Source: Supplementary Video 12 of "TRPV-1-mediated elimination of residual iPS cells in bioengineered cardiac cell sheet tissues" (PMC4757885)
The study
The authors work with human induced pluripotent stem (iPS) cells and with heart cells made from them in a bioreactor, intended for engineered cardiac cell sheets. They test how undifferentiated and differentiated cells respond to activation of TRPV-1, a calcium-permeable cation channel opened by heat (about 42 °C) or by chemical agonists.

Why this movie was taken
It belongs to a set of three comparing vehicle and two doses (0.5 and 5 µM) of the TRPV-1 agonist OLDA (N-oleoyldopamine). This one shows iPS cell-derived cardiomyocytes after 1 day with 5 µM OLDA, the higher dose. The paper calls the cells cardiomyocytes in one place and cardiac cells in another, so other cell types, such as fibroblasts, may be present. It is a single panel of live, unlabelled cells; it looks like phase contrast, with no fluorescent marker. Original magnification ×10. No clock or scale bar is visible, and the frame interval is not stated. The iPS line used here is not stated.

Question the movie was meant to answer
What is the state and behaviour of these cells after one day in the agonist?

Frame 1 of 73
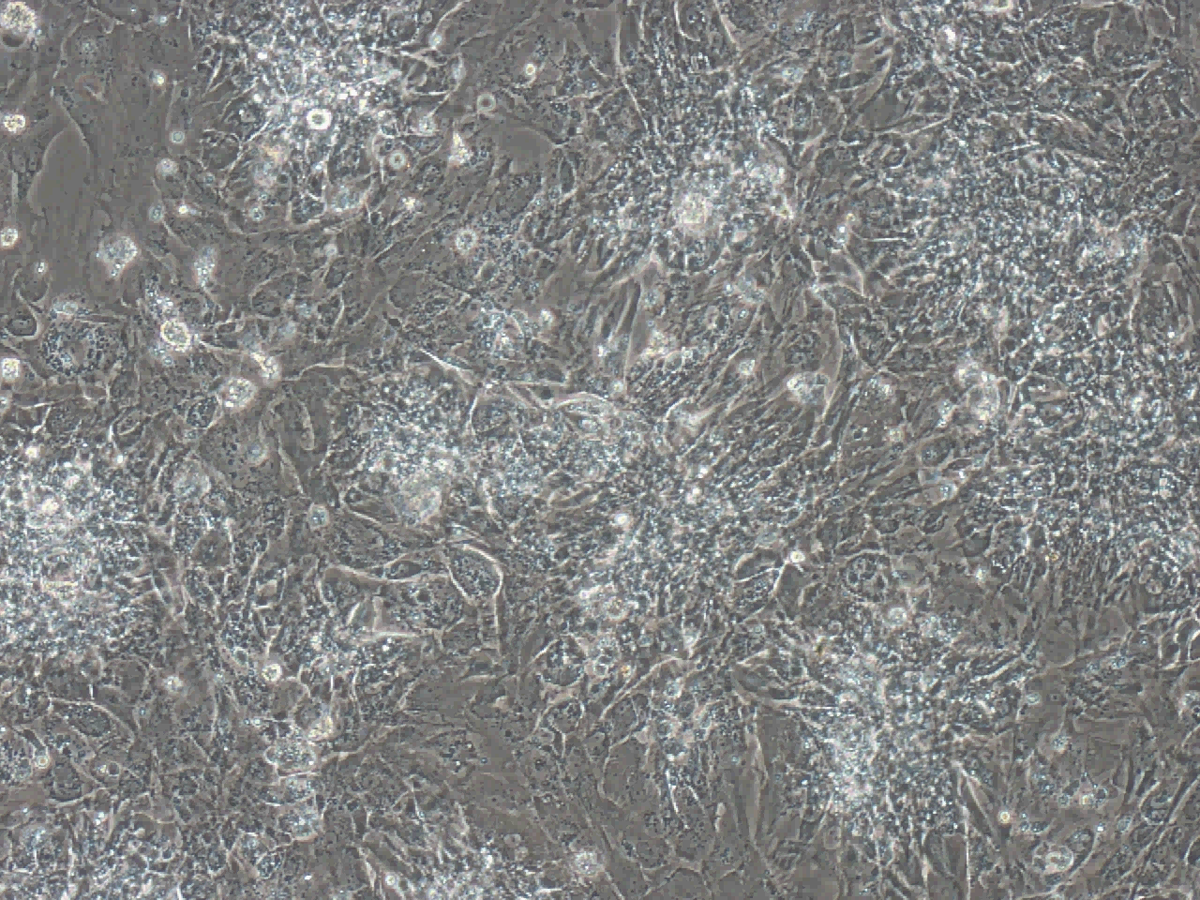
These iPS-derived heart cells form an attached, largely confluent sheet after a day in 5 µM OLDA, without the wholesale rounding and detachment that mass death would bring. Thick, granular, refractile mounds are probably where cardiomyocytes pile up. Between them lie thin, flat cells and aligned spindle-shaped ones with clear edges, perhaps fibroblast-like, though phase contrast cannot assign identity. Scattered round, phase-bright cells sit on or among them, most visibly near the sparse, flat area at one edge; these may be dying, loosely attached or simply left over from plating, and without the vehicle movie I cannot blame the agonist.

In cardiomyocytes generally, an action potential opens L-type calcium channels, the entering calcium releases more from the sarcoplasmic reticulum, and myofibrils shorten until calcium is pumped away. Gap junctions pass excitation between neighbours, so a connected sheet can beat together and drag passive cells along. OLDA would add a calcium leak wherever functional TRPV-1 is present; sustained overload can disturb rhythm, lock cells in contracture or kill them. The test is therefore whether these cells still contract and relax, and how widely they do so together. A single frame shows preserved structure but cannot show beating.

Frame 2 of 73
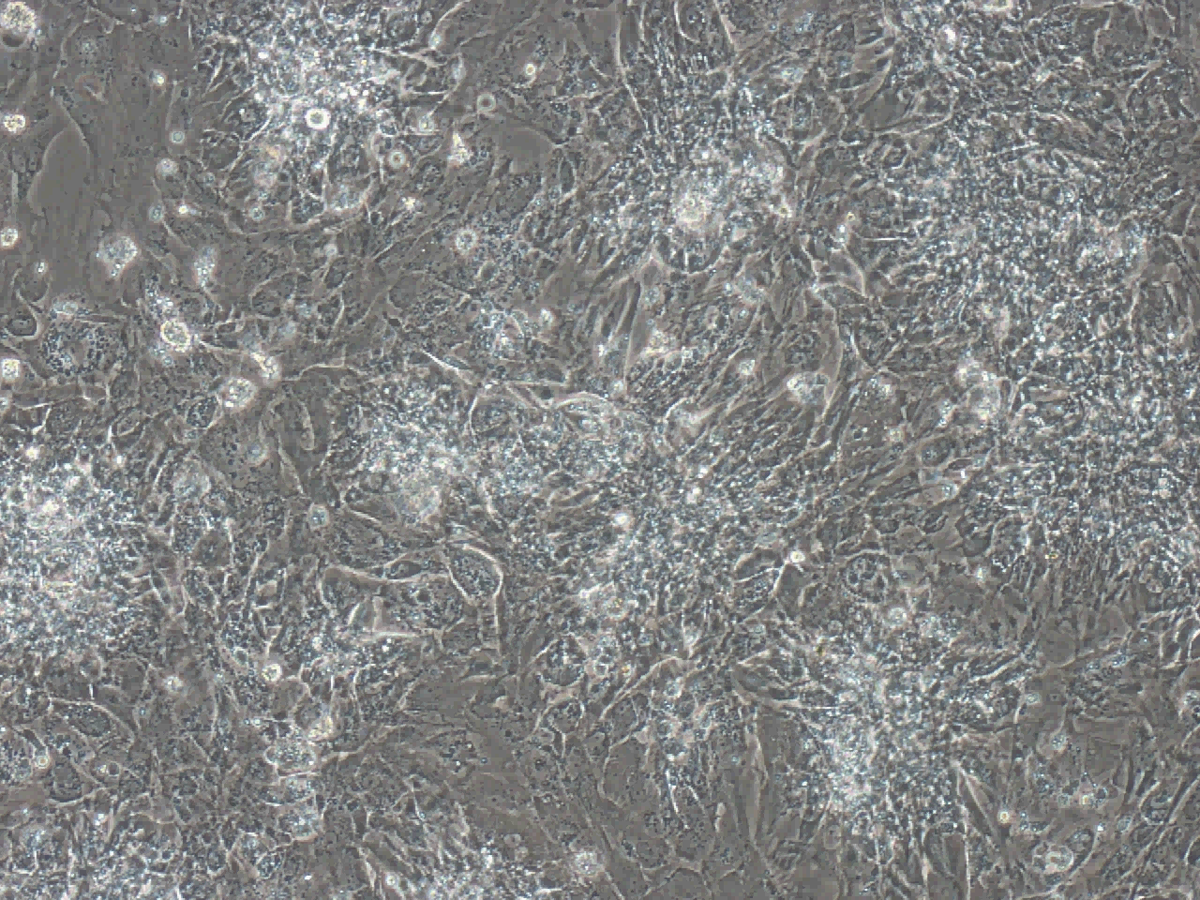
The cardiomyocytes in the dense mounds are shortening over this single step. The contents of most mounds shift inward, toward the middle of their own mound, by a few hundredths of a rounded cell's diameter. The mounds at opposite ends of the field do this in the same step, while the sparse, flat area and the spindle-shaped cells far from any mound do not move at all. Opposed inward pulls next to motionless cells cannot be stage drift, so I read this as contraction, although the movement is too small to notice by eye.

Myofibrils anchored to the plastic and to neighbouring cells generally pull almost isometrically, which would explain such a small excursion. Separate mounds pulling together would suit cells joined by gap junctions, though one step cannot show the order of activation. A contraction caught here says that excitation and myofibrils still work after a day in OLDA. Release has yet to be seen, so contracture by calcium overload is not excluded.

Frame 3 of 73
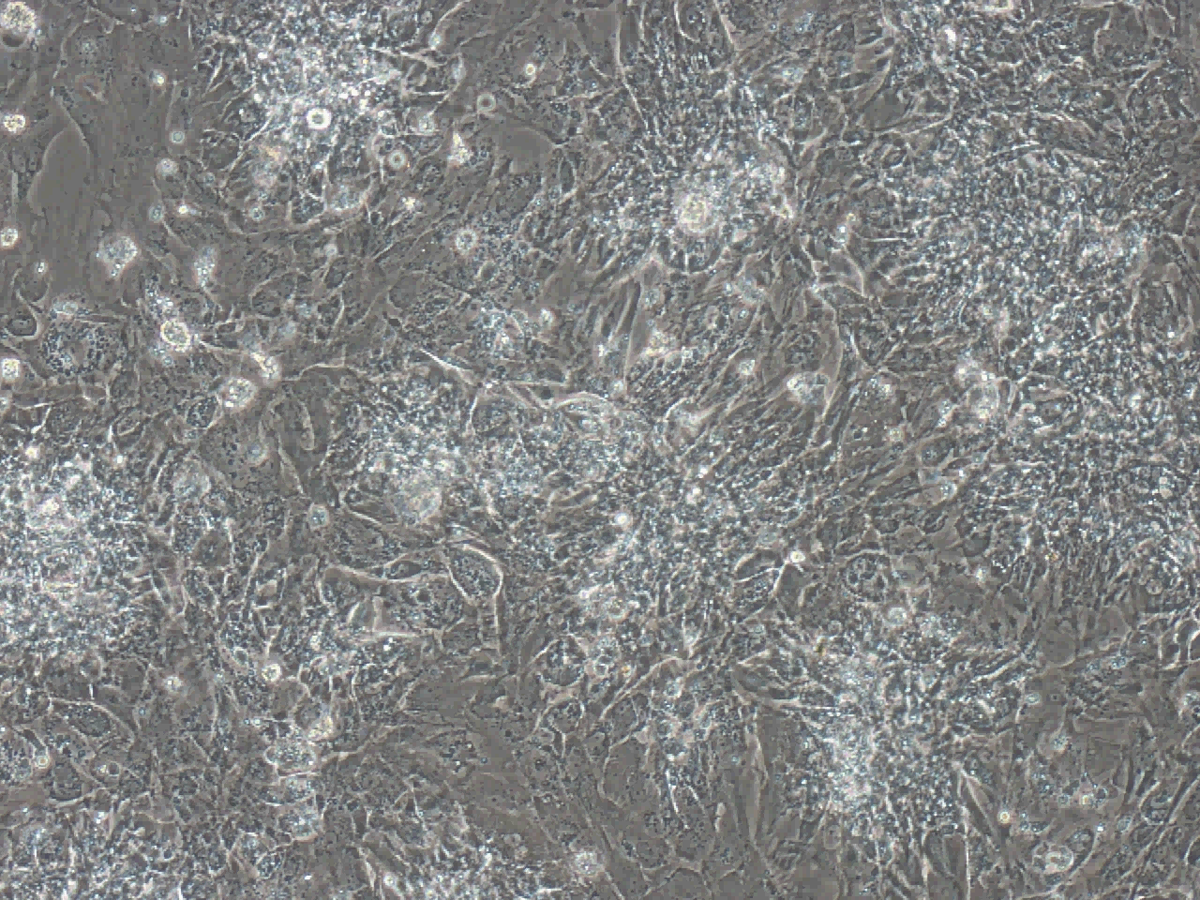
The heart cells have begun to relax. The contents of the mounds move back outward over this step and undo roughly half of the shortening seen at frame 2. This happens in all the dense areas together, so the grain that rearranges there is tissue moving. The sparse, flat area and the spindle-shaped cells away from the mounds stay still.

Relaxation in cardiomyocytes generally follows when the sarcoplasmic reticulum and the surface membrane clear calcium and the stretched surroundings pull the cells back to length. Release within one step of the peak means that calcium is being removed, and it argues against cells locked in contracture by a TRPV-1 leak. The spindle-shaped cells bordering one mound have so far moved with it by a pixel or less, so they are probably passive passengers, though contractile cells cannot be told apart by shape. One cycle does not yet show a rhythm.

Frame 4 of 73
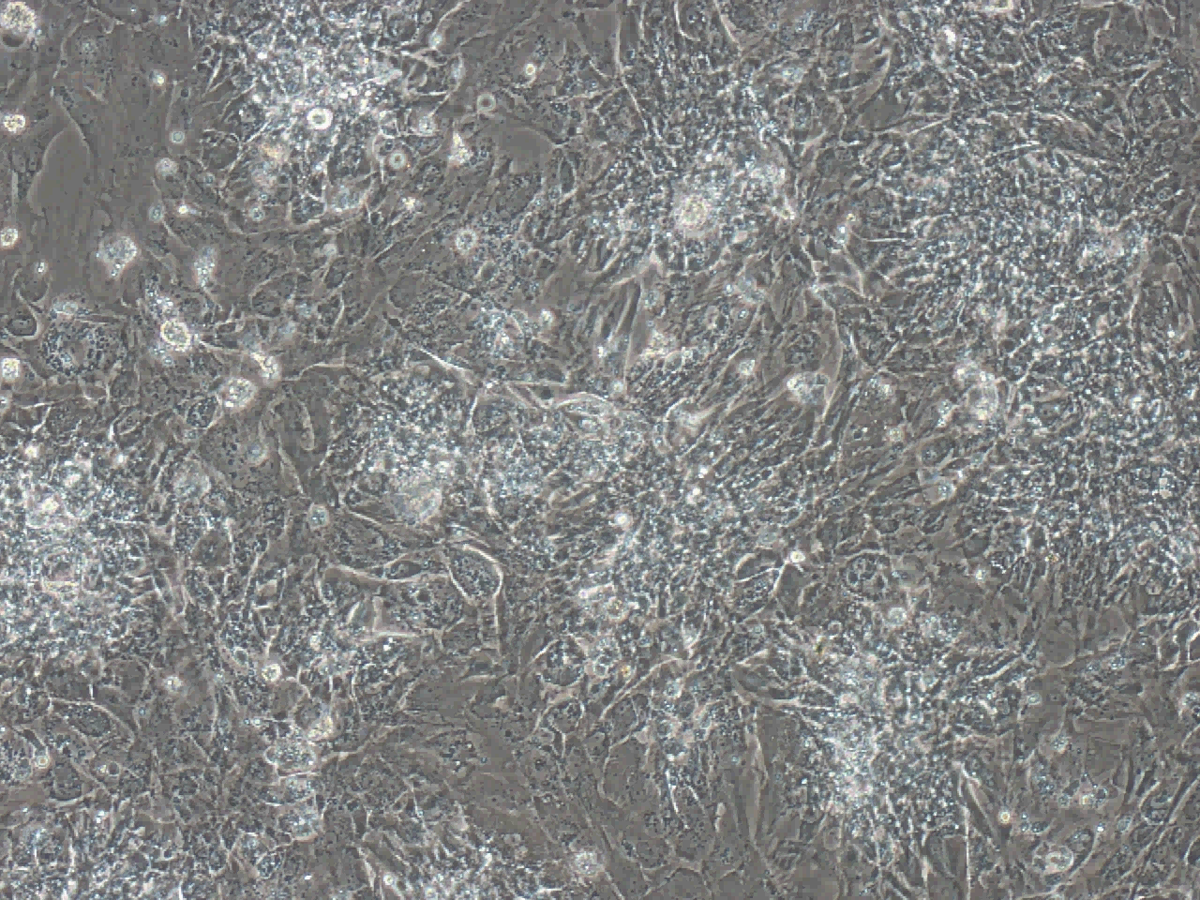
The heart-cell sheet finishes relaxing at this frame. The contents of the dense mounds, including the broad granular area, move outward once more by a similar amount to the previous step, so nearly the whole shortening seen at frame 2 has now been released. The change spans all the mounds and is a return to length, so it is not the start of a contraction. The sparse, flat area again stays fixed.

A contraction that peaks and is released within two steps is what a twitch would look like: calcium rises, myofibrils shorten, and pumps then clear the calcium. Because the distant mounds also let go together, their calcium transients are probably timed by a shared electrical signal. Complete release after a day in OLDA means that any extra calcium entry through TRPV-1 is not holding these cells shortened. Whether the beat repeats regularly is still to be seen.

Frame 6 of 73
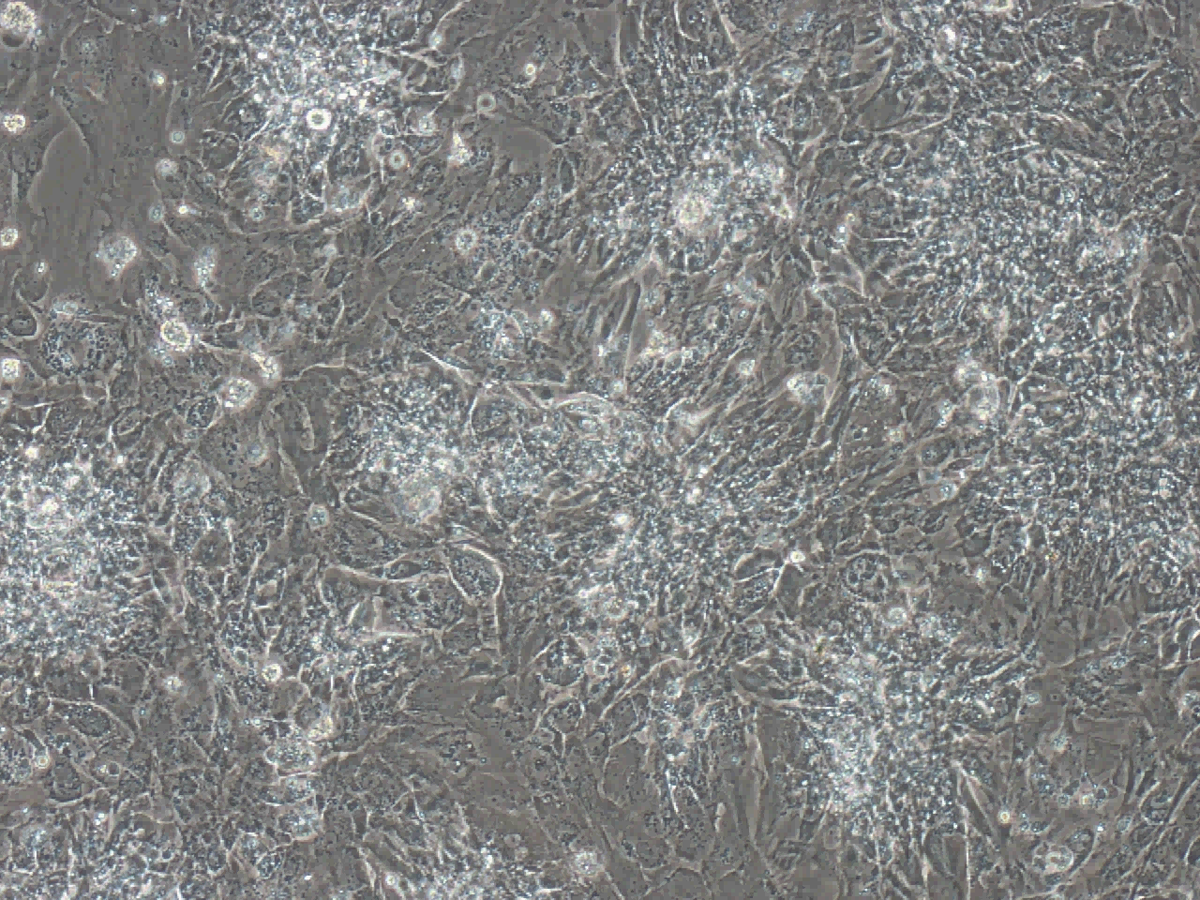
The heart cells contract again. The sheet rests without change from frame 4 to 5, and then all the dense mounds pull inward together by frame 6, reaching about two thirds of a full shortening. Their bright grain crowds toward the middle of each mound. The direction of pull at each place repeats that of the first beat, so this is the same tissue twitching again. The sparse, flat area and the distant spindle-shaped cells stay put, while spindle-shaped cells touching a mound are drawn along slightly.

A still pause followed by a simultaneous pull is the pattern of rest and twitch: pacemaking cells depolarise, excitation spreads, and calcium release shortens the myofibrils. Mounds in different parts of the field start within the same step, which would suit spread through gap junctions faster than this sampling resolves. Two contractions with complete relaxation between them say that the cells still beat spontaneously in OLDA and are not in contracture.

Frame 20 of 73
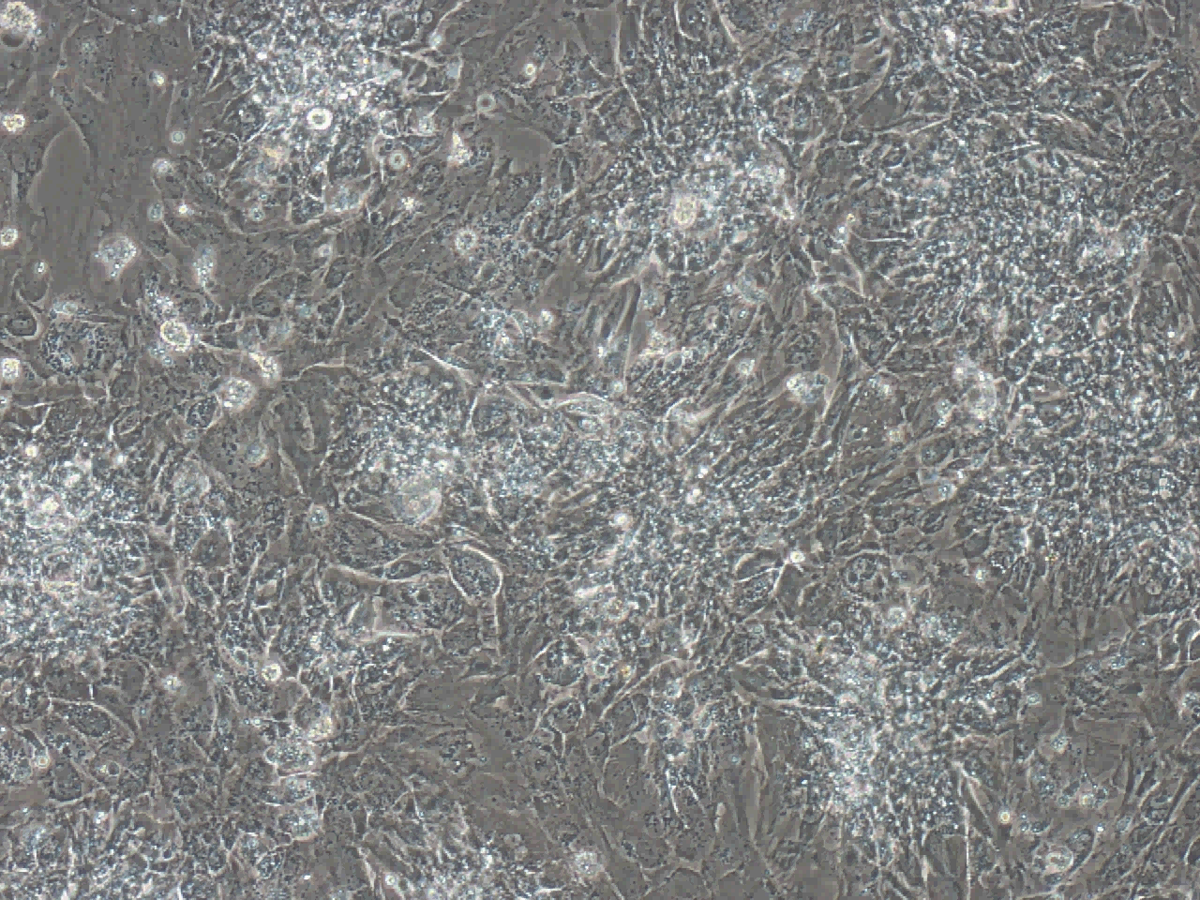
The heart-cell sheet beats rhythmically. After the contraction that peaks around frames 6 to 7, the mounds shorten together again at 11 to 12 and 16 to 17, with full relaxation and a short rest between, and they are at rest at frame 20. The interval is just under five frames. Every mound pulls toward its own middle each time, and the spindle-shaped cells that touch a mound are tugged with it, while those farther away and the flat area are not. One dense cluster at the edge of the field is already shortening at frame 15, when most of the sheet is still at rest. Excitation may therefore arrive from that side, though differences in the delay between excitation and contraction could also explain it.

The rounded cell on the mound beside the broad granular area is doing something separate. It creeps steadily away from that area, by about a third of its diameter over this interval, and each beat only jogs it. It is probably a loose cell sliding over the sheet. No new detachment or rounding appears, so regular excitation and calcium handling persist in OLDA.

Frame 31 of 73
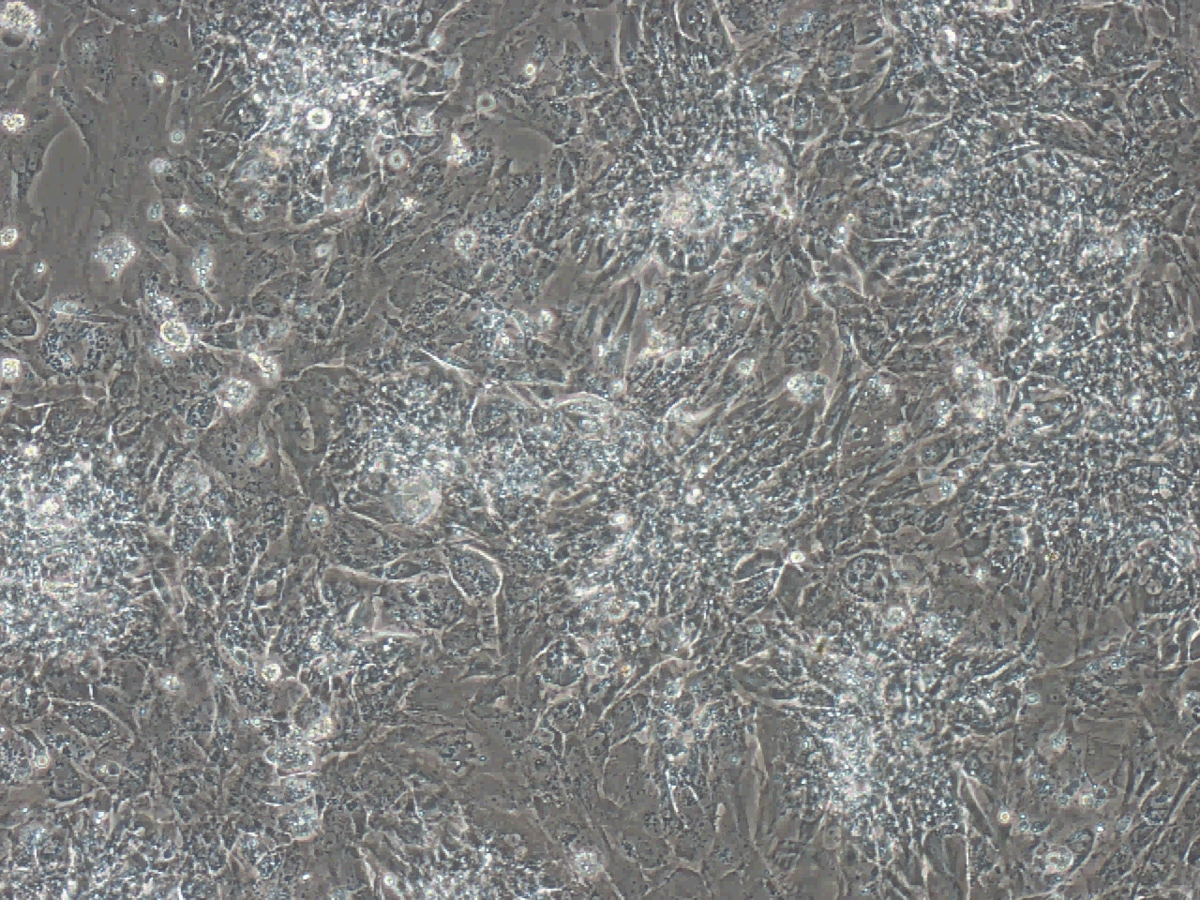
The heart cells keep beating at the same pace. The mounds shorten together at frames 21, 25 to 26 and 30, and frame 31 catches them letting go, with about a third of the shortening left. Contractions reach the same extent each time and return to the same resting position, so neither the force these cells can develop nor their relaxation is visibly failing. Full, repeated release argues against contracture from calcium overload across all the mounds, not just at one.

The rounded cell on the mound beside the broad granular area looks blurrier than at frame 20 and has crept a little farther away from that area. A loose cell drifting and changing height over the sheet would do this, so its focus is not a readout of contraction. Mounds, flat cells and borders persist with no new detachment. In mouse embryonic stem cell-derived cardiomyocytes, a TRPV-1 agonist raised calcium in about half of the cells (PMC4514823), so a leak in some cells here could coexist with a normal-looking rhythm.

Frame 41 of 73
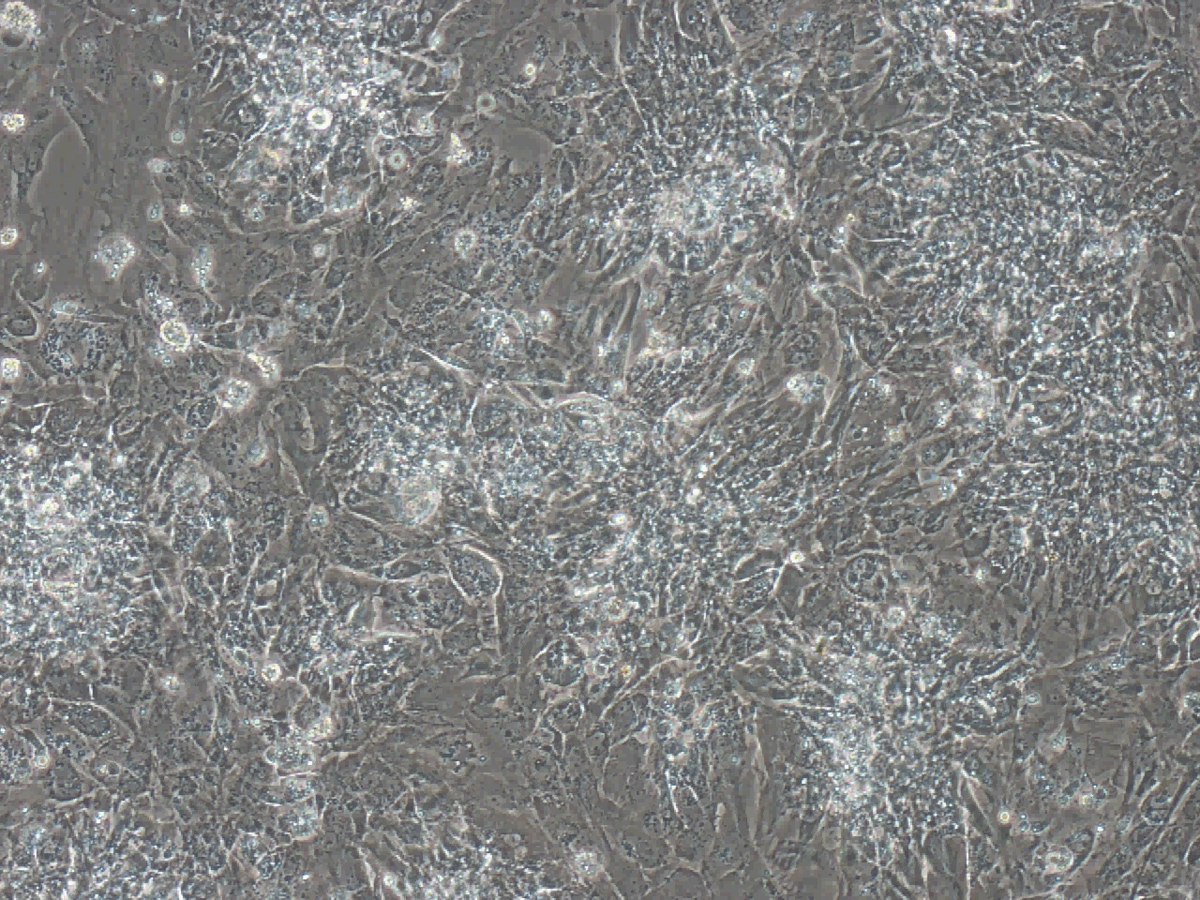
The heart-cell sheet continues its regular beat, with contractions at frames 34 to 35 and 39 to 40. By frame 41 the mounds have released most of the shortening, and the fine grain in the broad granular area is almost back where it was at rest. This near-return is the end of a twitch. Spindle-shaped cells beside the contracting mounds are drawn in and let go with them, while the distant ones and the flat area do not move.

The pattern fits cardiomyocytes whose ends are well anchored: they develop tension with each calcium transient but shorten only slightly. The spacing stays near 4.7 frames, and intervals of both four and five frames occur. The rounded cell beside the broad granular area remains blurred and keeps creeping the same way, which suits a loose cell and not the beat. No new rounding, detachment or gaps appear, so survival, attachment and rhythmic contraction are all holding in OLDA.

